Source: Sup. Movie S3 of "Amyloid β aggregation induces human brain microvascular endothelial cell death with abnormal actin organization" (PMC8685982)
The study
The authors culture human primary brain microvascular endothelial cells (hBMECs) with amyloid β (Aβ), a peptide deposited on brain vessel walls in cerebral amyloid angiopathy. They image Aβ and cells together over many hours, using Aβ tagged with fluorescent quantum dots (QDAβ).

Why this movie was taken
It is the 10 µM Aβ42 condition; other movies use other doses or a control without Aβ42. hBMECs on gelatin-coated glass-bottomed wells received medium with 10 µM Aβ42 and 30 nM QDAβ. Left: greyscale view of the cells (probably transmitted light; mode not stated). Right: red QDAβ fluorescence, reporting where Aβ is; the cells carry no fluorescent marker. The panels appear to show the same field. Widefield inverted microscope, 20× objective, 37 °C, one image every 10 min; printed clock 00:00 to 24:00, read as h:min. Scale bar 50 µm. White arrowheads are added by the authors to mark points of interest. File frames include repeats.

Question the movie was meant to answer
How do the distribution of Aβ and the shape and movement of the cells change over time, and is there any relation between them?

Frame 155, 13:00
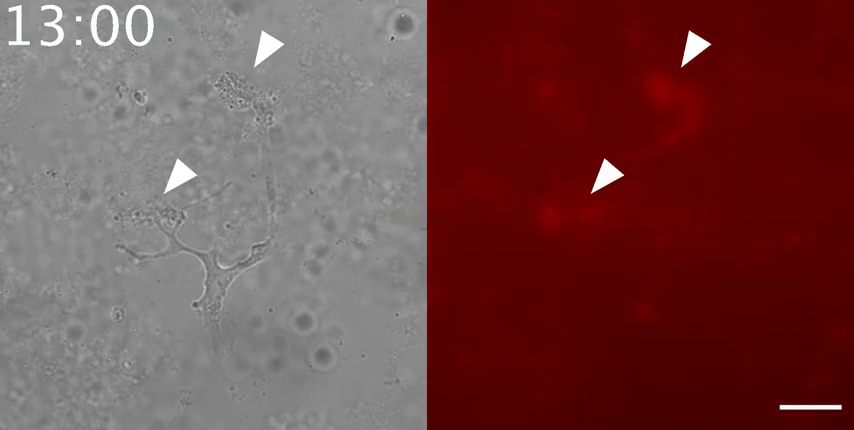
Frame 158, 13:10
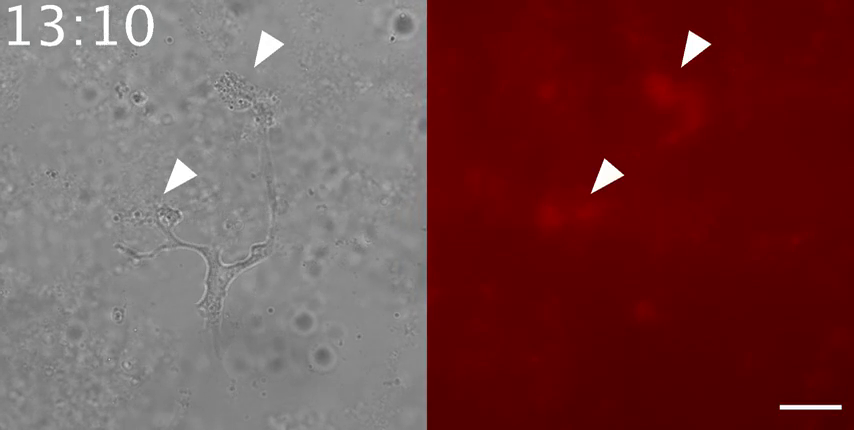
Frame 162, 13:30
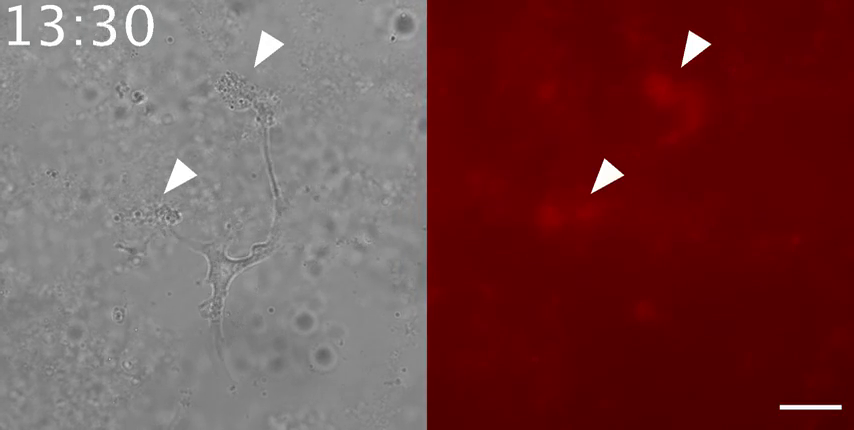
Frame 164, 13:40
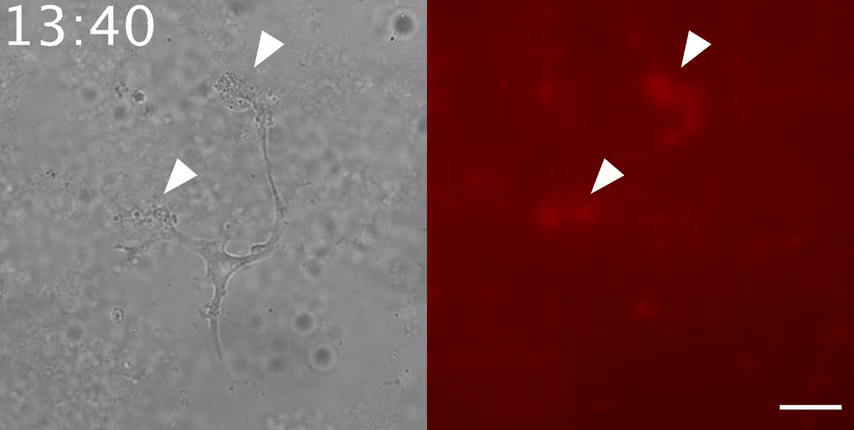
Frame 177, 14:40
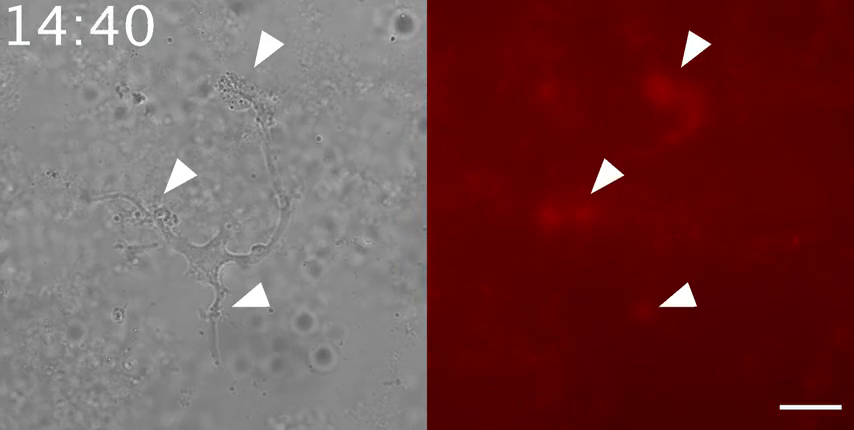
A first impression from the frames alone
Two separately carried Aβ foci and the cell body stop travelling in the same window, about 12:20-13:30. Seen: before about 13:00 one QDAβ focus follows the body and another follows the side tip, each over tens of µm. By 13:30-13:40 both are fixed. They stay fixed to 24:00 while branches cross, leave and return to them, and the body leaves the tail-neck focus behind. The body's own travel ends in the same window. Inference: Aβ turns from mobile cargo into fixed attachment. Two foci on different parts of the cell stopping together suggests a shared cause, such as aggregates bonding to gelatin or to a thickening Aβ layer, or a change of adhesion across the whole cell. Two unrelated snags are less likely but possible. The order of events matters. If the foci stop first, Aβ could confine the cell. If the cell stops first, the foci are passengers.

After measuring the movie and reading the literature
Carried amyloid clumps park, then hold the cell
In one vessel-wall cell given amyloid β, two of two tracked clumps that had travelled tens of micrometres with the cell became fixed within about an hour of each other and stayed fixed for ten hours, but whether one shared event or separate local snags stopped them could not be tested.

The question was whether two amyloid clumps on one brain endothelial cell, and the cell itself, stop travelling together, and whether that implies a common cause. The cause could not be tested: that needs pulling experiments, non-aggregating peptide and many cells. What follows is timing from one cell.

The parking of the clumps is real. Two of two tracked clumps, one under the body and one at the tip of a side branch, each cover about 80 µm of path between 8:50 and 13:50. The body clump is within 3 µm of its final place from 12:50. The tip clump is within 3 µm from 13:10 and makes its last step at 13:40. Both then stay within about 2 µm to the end. The red panel is partly frozen by compression, but granules in the unlabelled image agree, and drift is at most 2 pixels.

The body centroid shifts about 29 µm from 12:00 to 13:40, then shows little net travel. That late track touches an arrowhead, so the body's stop is approximate. The body then draws away from its parked clump while reshaping. The order suits clumps tethering the cell, but does not prove it.

For separate snags: the upper anchor parked about five hours earlier, and the tip clump is drawn along a granular thread to a deposit row already visible. The clumps' velocities correlate only weakly.

Against separate snags: that row itself finished settling between 12:00 and 13:00, both clumps brightened together at 12:30, and cell-free texture took its later pattern between about 12:30 and 14:00. Static debris rings flicker in the same minutes, so stage or focus jitter may explain part. I favour separate lodging at about 60% and a shared setting of the layer at about 25%.

One of four other movies repeats part of this: the arrowed 5 µM clump travels about 65 µm and nearly parks at 18:10, with 10 µm of later shift, while another keeps moving. Synchrony does not repeat. The single amyloid-free cell keeps shifting.

The paper already reports anchoring and suppressed motility and shows this cell in Fig. 2A. It does not say that the later anchors were first carried, or when they stopped. Earlier PC12 work describes aggregates at active protrusions staying in place after death. What remains new is small: on this cell, two anchors were cargo before they lodged.

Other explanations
1. Shared trigger: the Aβ layer sets at about 12:00-13:30 and traps the foci. About 25%. For: cell-free patches reach their later pattern then (right 0.22 at 12:00 to 0.62 at 13:00; upper left 0.15 to 0.80); 30-min self-correlation then stays high, mostly above 0.8; row settling and joint brightening, above. Against: static debris rings show the same bursts of change at 12:30-12:40, so stage or focus jitter explains part; texture contrast rises steadily; the lower-left patch changes gradually; the upper anchor parked at about 8 h.
2. Cell-wide change of adhesion or motility, foci being passengers. About 10%. Against: branches extend and withdraw to 24:00 and the body separates from the parked tail focus. For: foci paused together at about 10:10-10:50 while the body was slow, and the late body track is weak.
3. Chance timing of unrelated snags is part of the best reading. My assumption-laden estimate (uniform, independent stops over 18 h): 9% for a chosen pair within 50 min, 45-64% for some pair among 4-5 foci. It was not simulated, and two of those foci hardly moved, so it does not exclude a shared cause.
4. Compression, drift or arrowhead artefact. About 5% for the foci. Brightfield and red agree and drift is at most about 2 px.

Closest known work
Nearest opened: PMC8685982 (source; opened): same movie, same anchoring and confinement claim. Left as new: 2 of 2 late anchors were carried tens of µm first, with stopping times.
PMC7297742 (passages opened): same group and probe; in PC12 cells Aβ42 aggregates form preferentially at moving protrusions and stay in place after cell death. In the passages read, no dragging then parking. Its movies and figures were not viewed.
PMC8123791 (abstract only): titin amyloid impairs cell adhesion with actin disorganisation; related, opposite in sign for attachment.
PMC2794548 (opening of abstract only): QDAβ imaging; no anchoring in what I read.
Eight searches of titles and abstracts do not establish that nobody has reported carriage before anchoring.

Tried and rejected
Automated body mask with hole filling failed after 13:40; the repeat touches the arrowhead. The first backward side track jumped to the body focus before 8:40; an early side track was run separately. Gaussian widths were too noisy to separate settling into focus from growth; the joint amplitude rise at 12:30 is unexplained. Patch UM contains an arrowhead. Patch decorrelation as proof of layer setting was rejected because static rings burst together with it. Some S4 tracks were lost when foci merged, met the arrowhead or left the field. The control centroid is a rough texture-weighted measure without a checked mask.

